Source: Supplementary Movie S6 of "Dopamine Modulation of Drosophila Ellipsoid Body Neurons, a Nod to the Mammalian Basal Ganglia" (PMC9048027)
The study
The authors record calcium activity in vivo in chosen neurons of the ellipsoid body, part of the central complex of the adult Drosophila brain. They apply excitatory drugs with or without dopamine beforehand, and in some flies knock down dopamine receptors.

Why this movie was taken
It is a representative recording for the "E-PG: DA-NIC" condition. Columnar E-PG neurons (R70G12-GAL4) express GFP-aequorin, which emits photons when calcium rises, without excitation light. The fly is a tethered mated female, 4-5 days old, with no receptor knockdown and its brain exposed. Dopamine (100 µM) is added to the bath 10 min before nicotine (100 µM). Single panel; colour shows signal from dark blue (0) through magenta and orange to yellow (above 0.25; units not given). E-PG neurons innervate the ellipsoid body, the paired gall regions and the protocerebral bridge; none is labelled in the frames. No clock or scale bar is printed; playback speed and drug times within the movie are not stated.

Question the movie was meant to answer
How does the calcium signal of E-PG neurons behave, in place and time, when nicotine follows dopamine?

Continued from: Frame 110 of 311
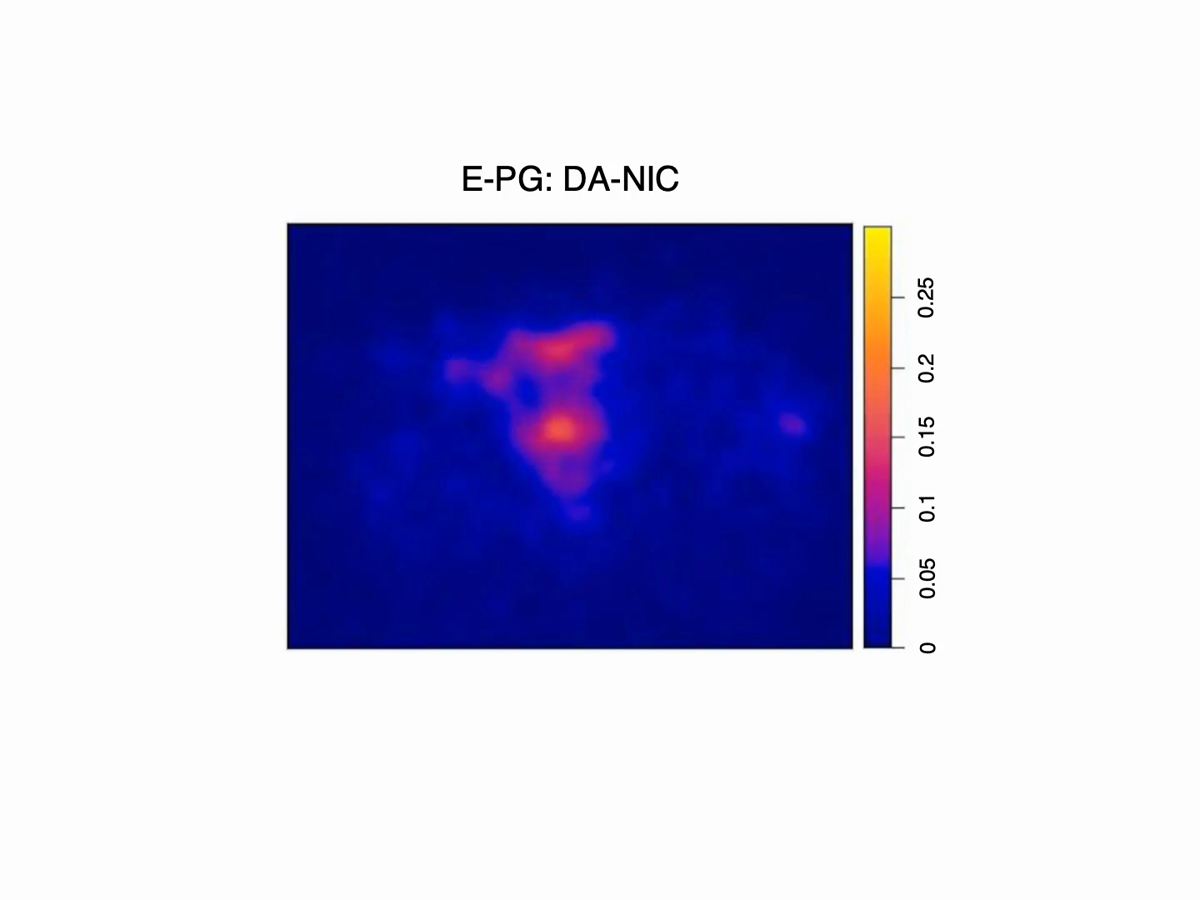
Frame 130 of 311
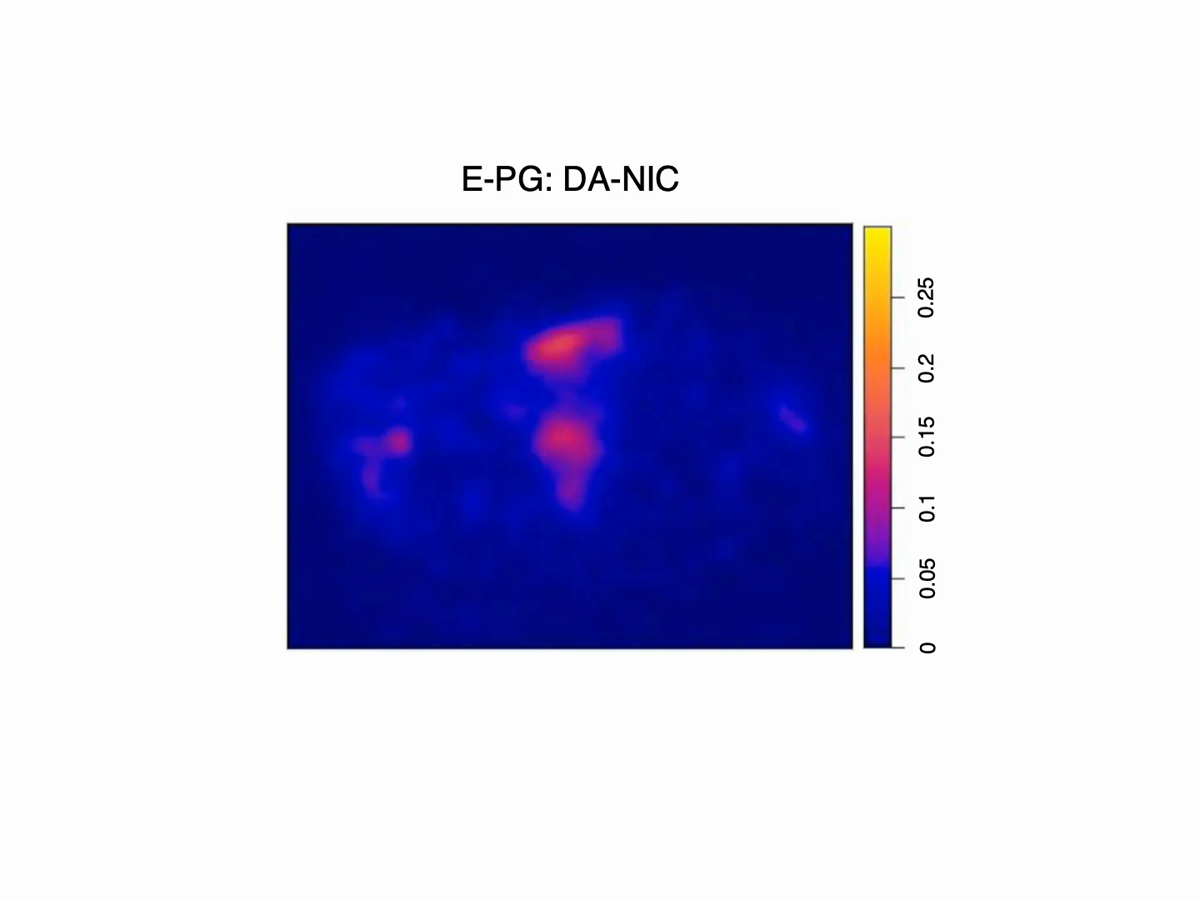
E-PG neurons recruit a new lateral compartment while central calcium keeps redistributing. Weak spots near 0.08 appear on the side of the centre opposite the outer spot, grow within about one signal map into a broad domain near 0.15, then hollow and shrink to a hooked remnant near 0.1. A faint strand joins the domain to the band at its peak, so excitation may have spread along connecting neurites, although late nicotine penetration would also fit. The earlier outer domain also became a hollow arc and lay about as far from the core on the other side, so the two are probably left and right counterparts activated far out of step. This weakens my objection to one-sidedness at frame 51. They form a wider pair outside the nearer foci, which are compact and almost equally spaced about the core and so remain the better gall candidates; the outer pair could be lateral bridge, other neuropil or cell-body clusters.

The band dips to about 0.12, then rises to about 0.15, as the core falls from about 0.17 to about 0.13 and the neuropil between them goes nearly quiet. This supports separate control of calcium in the band, probably by persistent local entry, and favours a bridge–ellipsoid body pair without proving it.

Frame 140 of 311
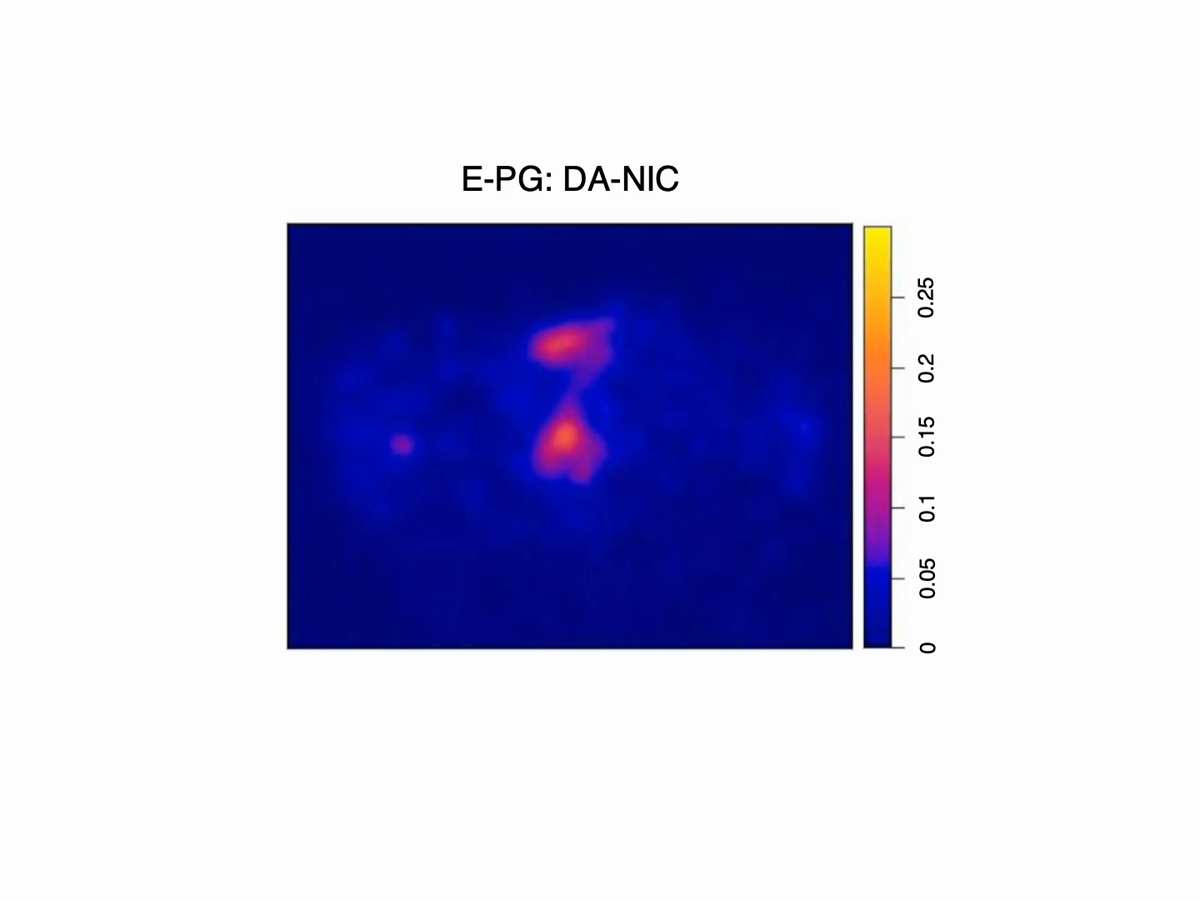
E-PG neurons now bring calcium back up in the central core while their lateral compartments shut down. The core recovers from about 0.13 to about 0.17 within one signal map and stays there in the next, so its earlier fall was not simply aequorin running out. Calcium entry must be outpacing extrusion again, perhaps through residual nicotinic drive or recurrent input. The core also loses its tail and becomes two-lobed away from the band, which suggests that different neurites are active, although the lobes cannot be assigned to sectors.

The band stays near 0.15 while a weak strand, at most about 0.09, reappears between it and the core, then narrows to a neck near 0.07. A single narrow link fits a neurite tract between bridge and ellipsoid body better than opposite arcs of one ring, though overlapping scattered light could contribute.

The lateral hook collapses to a spot between about 0.06 and 0.08 and the opposite outer spot nearly disappears, so the late lateral recruitment was brief.

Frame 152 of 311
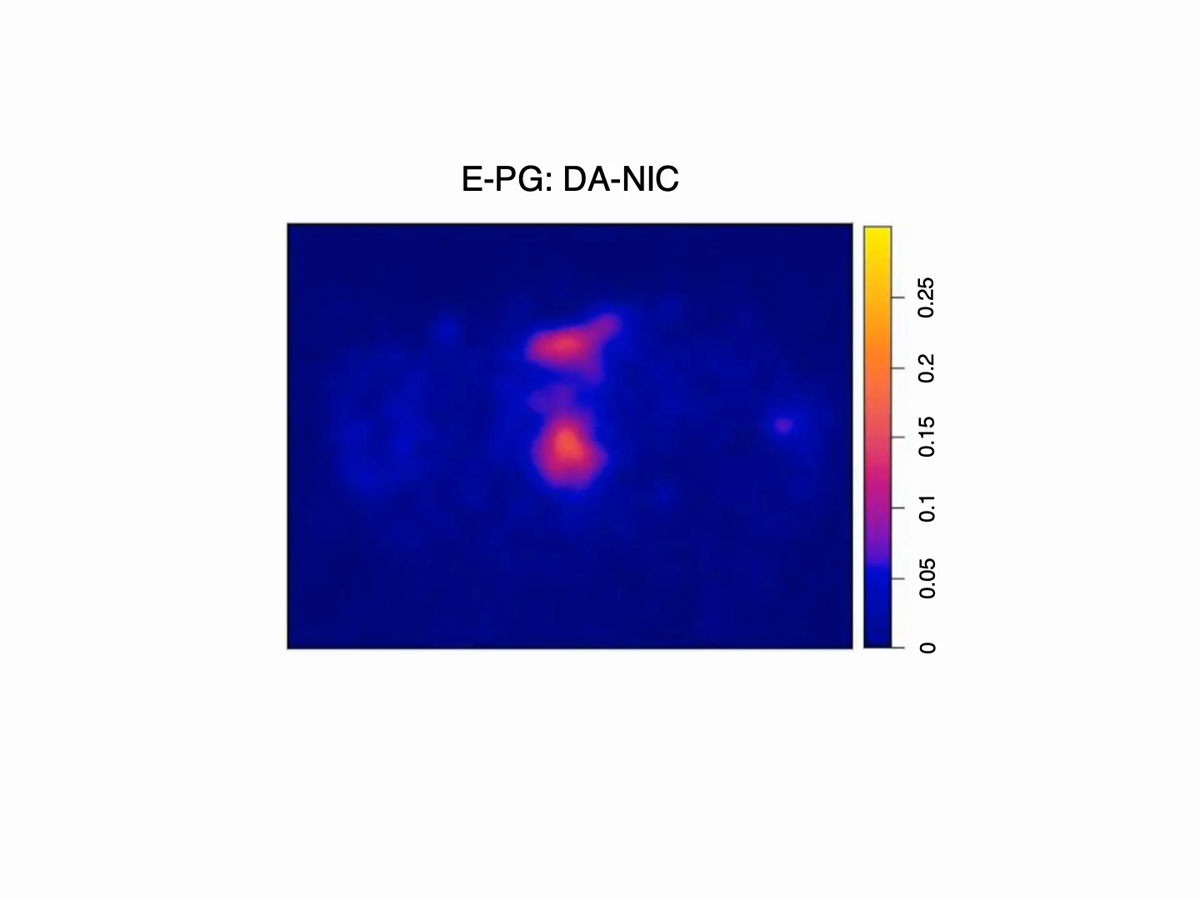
E-PG neurons now hold a near-plateau in their two central compartments: the core stays near 0.17 and the band, slightly below its recent 0.15, near 0.14. Calcium entry is probably almost balancing extrusion in both, sustained by residual nicotinic or recurrent excitation. Because emission consumes aequorin, nearly steady light also means neither compartment has run out of reporter.

The neuropil between them stays weak and unstable. The narrow link breaks into an isolated spot, then a patch near 0.07 to 0.08 forms against the core, off to one side and still separated from the band. This weakens the neurite-tract reading I gave at frame 140, because a tract should keep its course. The core's two lobes also merge into one rounded domain, so they probably did not mark distinct active neurites.

Laterally, the hook's last spot disappears while the opposite outer spot returns near 0.07, then eases to just above 0.06. Alternating left–right activity is possible, but sparse photon counts could explain it equally well.

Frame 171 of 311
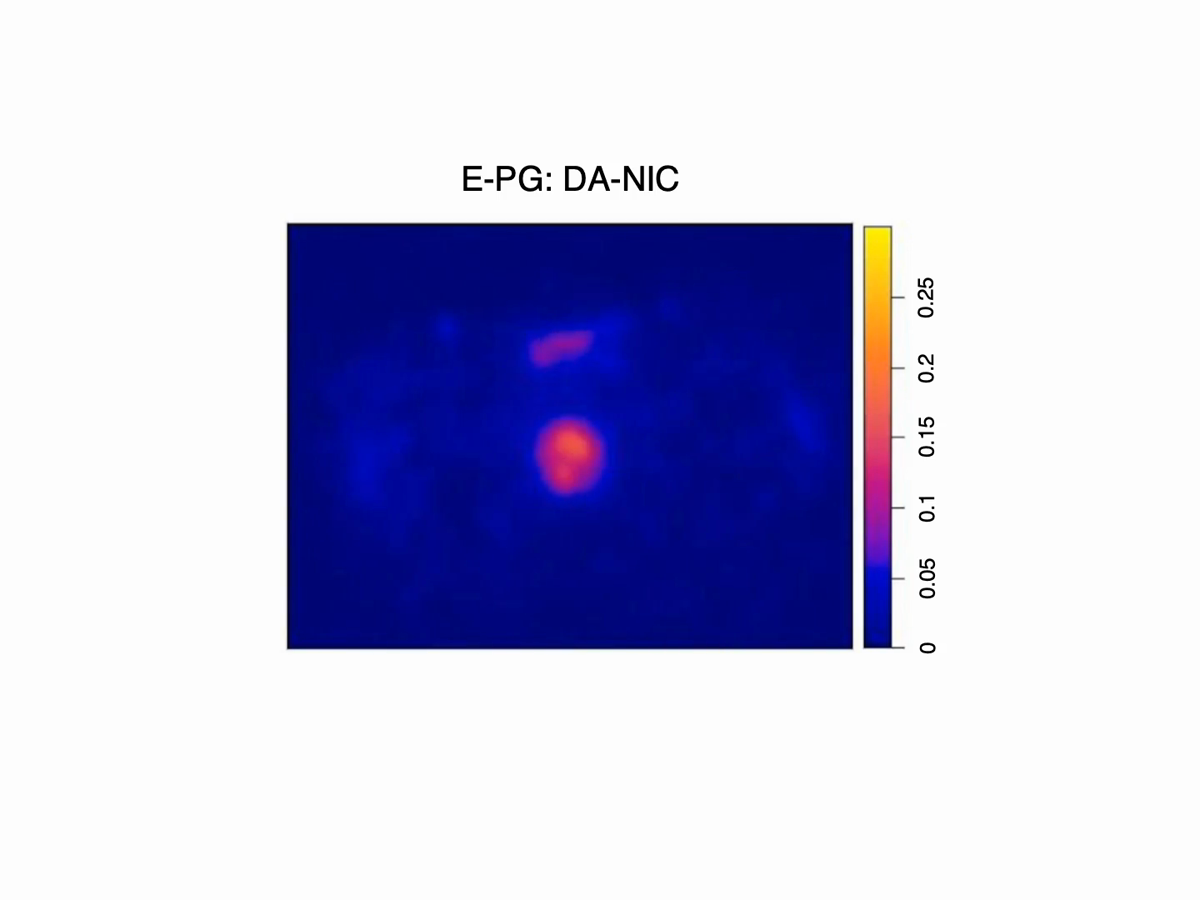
E-PG calcium is now falling in the band while the core keeps its activity, so the shared plateau I described at frame 152 lasts only in the core. The band eases from about 0.14 to about 0.12, then loses one arm and drops to a thin strip near 0.09. The core dips briefly to about 0.13, then fluctuates up to about 0.17 with no lasting trend.

Calcium extrusion has probably overtaken entry in the band as its nicotinic or synaptic drive weakens, while residual excitation still supports the core. Aequorin depletion is a less likely cause, because the core has emitted far more light, unless the band holds little reporter. If the band is the protocerebral bridge and the core the ellipsoid body, axonal calcium is declining while dendritic calcium persists, but that assignment is still a guess.

The neuropil between them briefly reconnects near 0.07, then goes quiet. The core's outline changes with each signal map before becoming round, and no central hole appears, so its shape says little about individual sectors. The lateral spots only flicker.

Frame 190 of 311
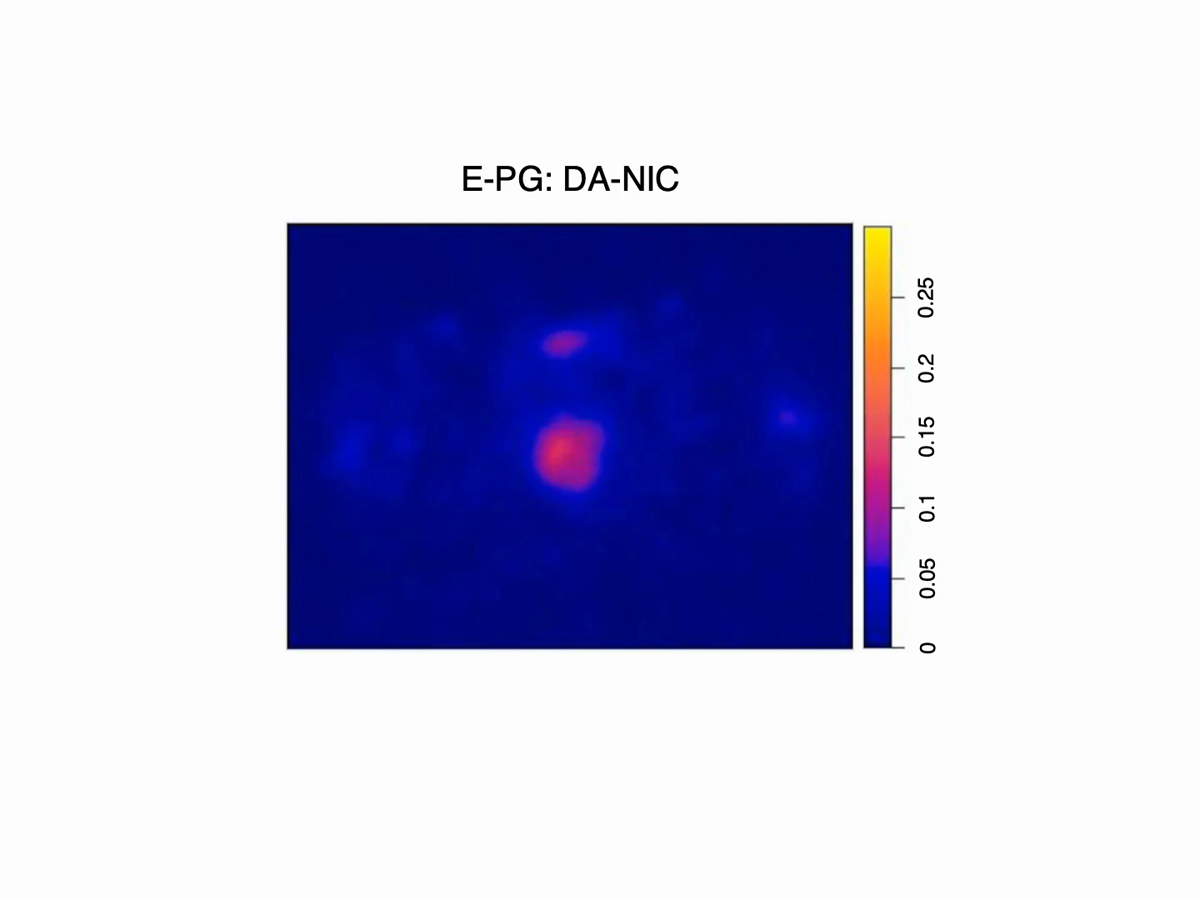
E-PG neurons are winding down slowly: the core may now be following the band, although it remains the dominant site of calcium activity. Its peak slips over successive signal maps from about 0.17 to about 0.13 while its area barely changes. That is still within the 0.13–0.17 range I gave at frame 171, so a sustained decline is only probable. Falling brightness at constant area fits the same neurites carrying less calcium, as nicotinic drive weakens or aequorin runs down, better than neurites dropping out.

The band's fall has slowed. It shortens, briefly shows as two spots, and ends as one small focus still near 0.08–0.09, so residual calcium entry probably persists there. Because its edges lie close to the display's step near 0.06, the shortening may overstate the loss of active neurites.

One outer spot returns in the same region, near 0.06. That recurrence makes pure counting noise less likely, but its source remains unidentified.

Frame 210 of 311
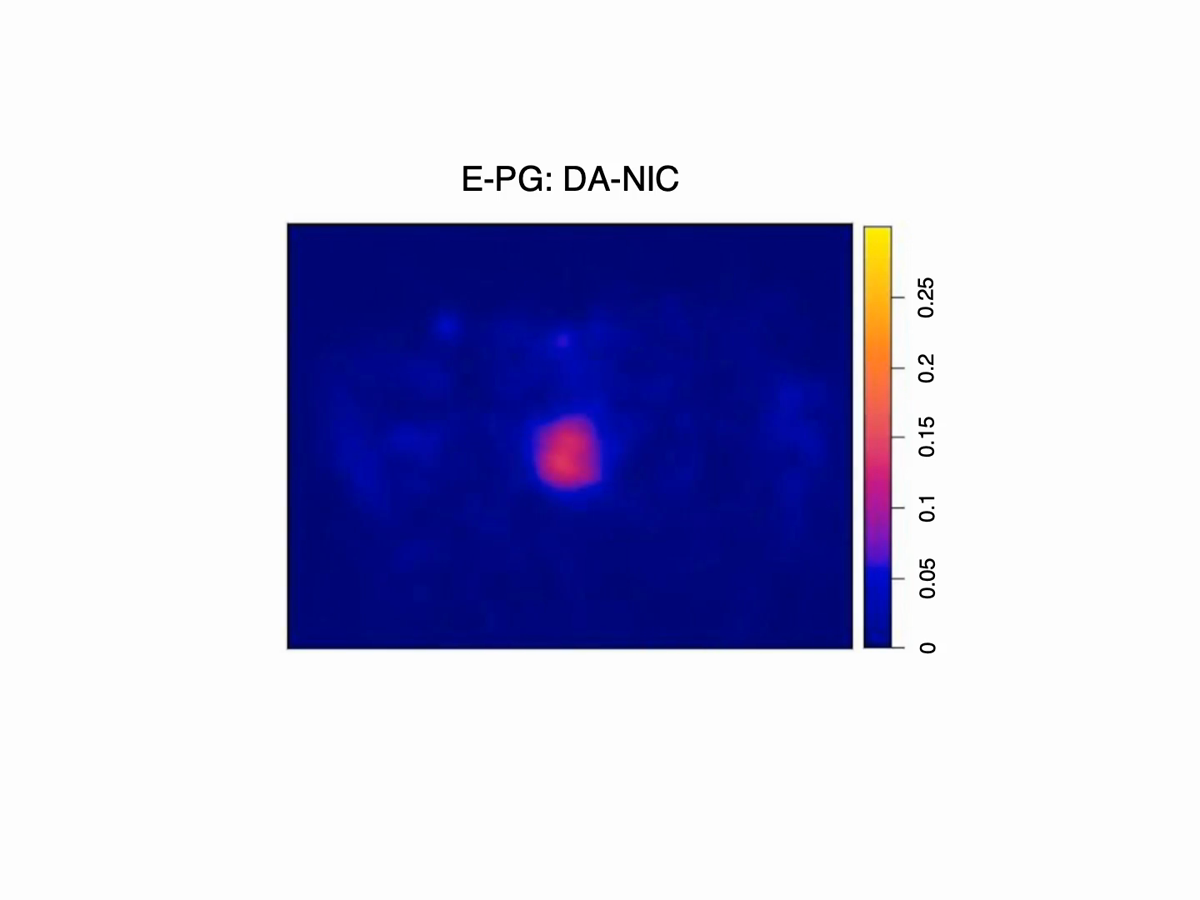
E-PG calcium activity has contracted almost entirely into the core, which holds steady while the band drops out. The band's last focus shrinks to a point near 0.09, falls below about 0.06 by the next signal map, and returns only as a speck near 0.06, so the residual calcium entry I proposed there at frame 190 was short-lived. The core recovers slightly to about 0.15, then stays near 0.14 with its area unchanged, which weakens the sustained decline I called probable.

Calcium extrusion has probably returned the band close to baseline, while residual nicotinic or recurrent drive still balances extrusion in the core. The same neurons may span both compartments, so this would mean local control of calcium, although low remaining reporter in the band is possible.

Faint foci below 0.06 flank the band on both sides, one persisting throughout. They may be lateral parts of the bridge, which would make the band its middle, but they are too weak to settle the anatomy.

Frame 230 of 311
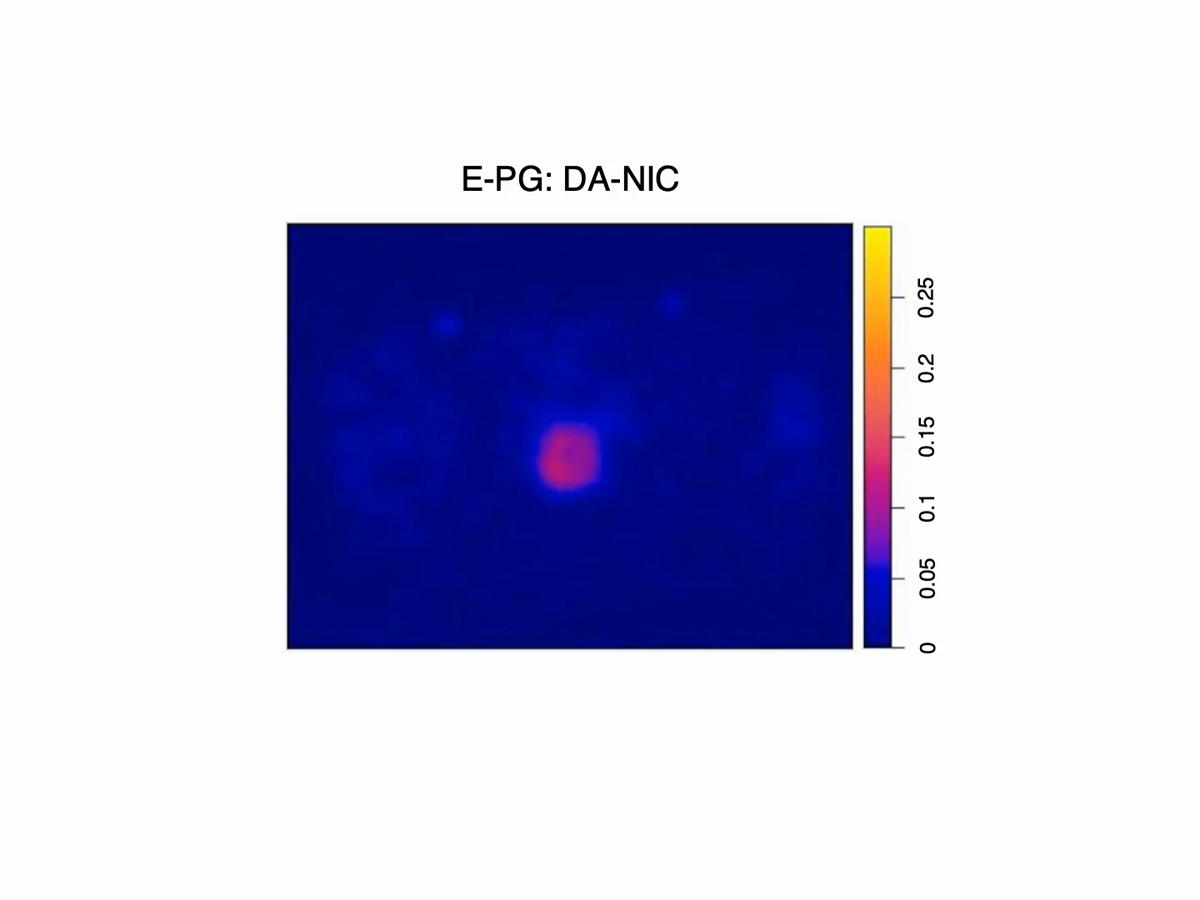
E-PG neurons are now losing calcium activity in the core as well, which falls below the 0.13–0.17 range it had held. It briefly reaches about 0.15, slips to about 0.13, partly recovers, then drops to about 0.12 in the latest signal map, its area shrinking slightly. The sustained decline I doubted at frame 210 now looks likelier, though its clearest step rests on one map. Extrusion is probably overtaking the residual nicotinic or recurrent drive; aequorin depletion could also contribute.

The last fall is uneven: an off-centre interior dims to about 0.09 while a crescent beside it stays near 0.11–0.12. This is the first hint of a ring, as expected for the ellipsoid body, but noise could produce it.

The band's speck vanishes and does not return. The foci flanking the band now persist together below 0.05, roughly symmetric about the core, so they are probably real paired structures, perhaps the bridge's lateral ends or cell-body clusters with slight residual calcium.

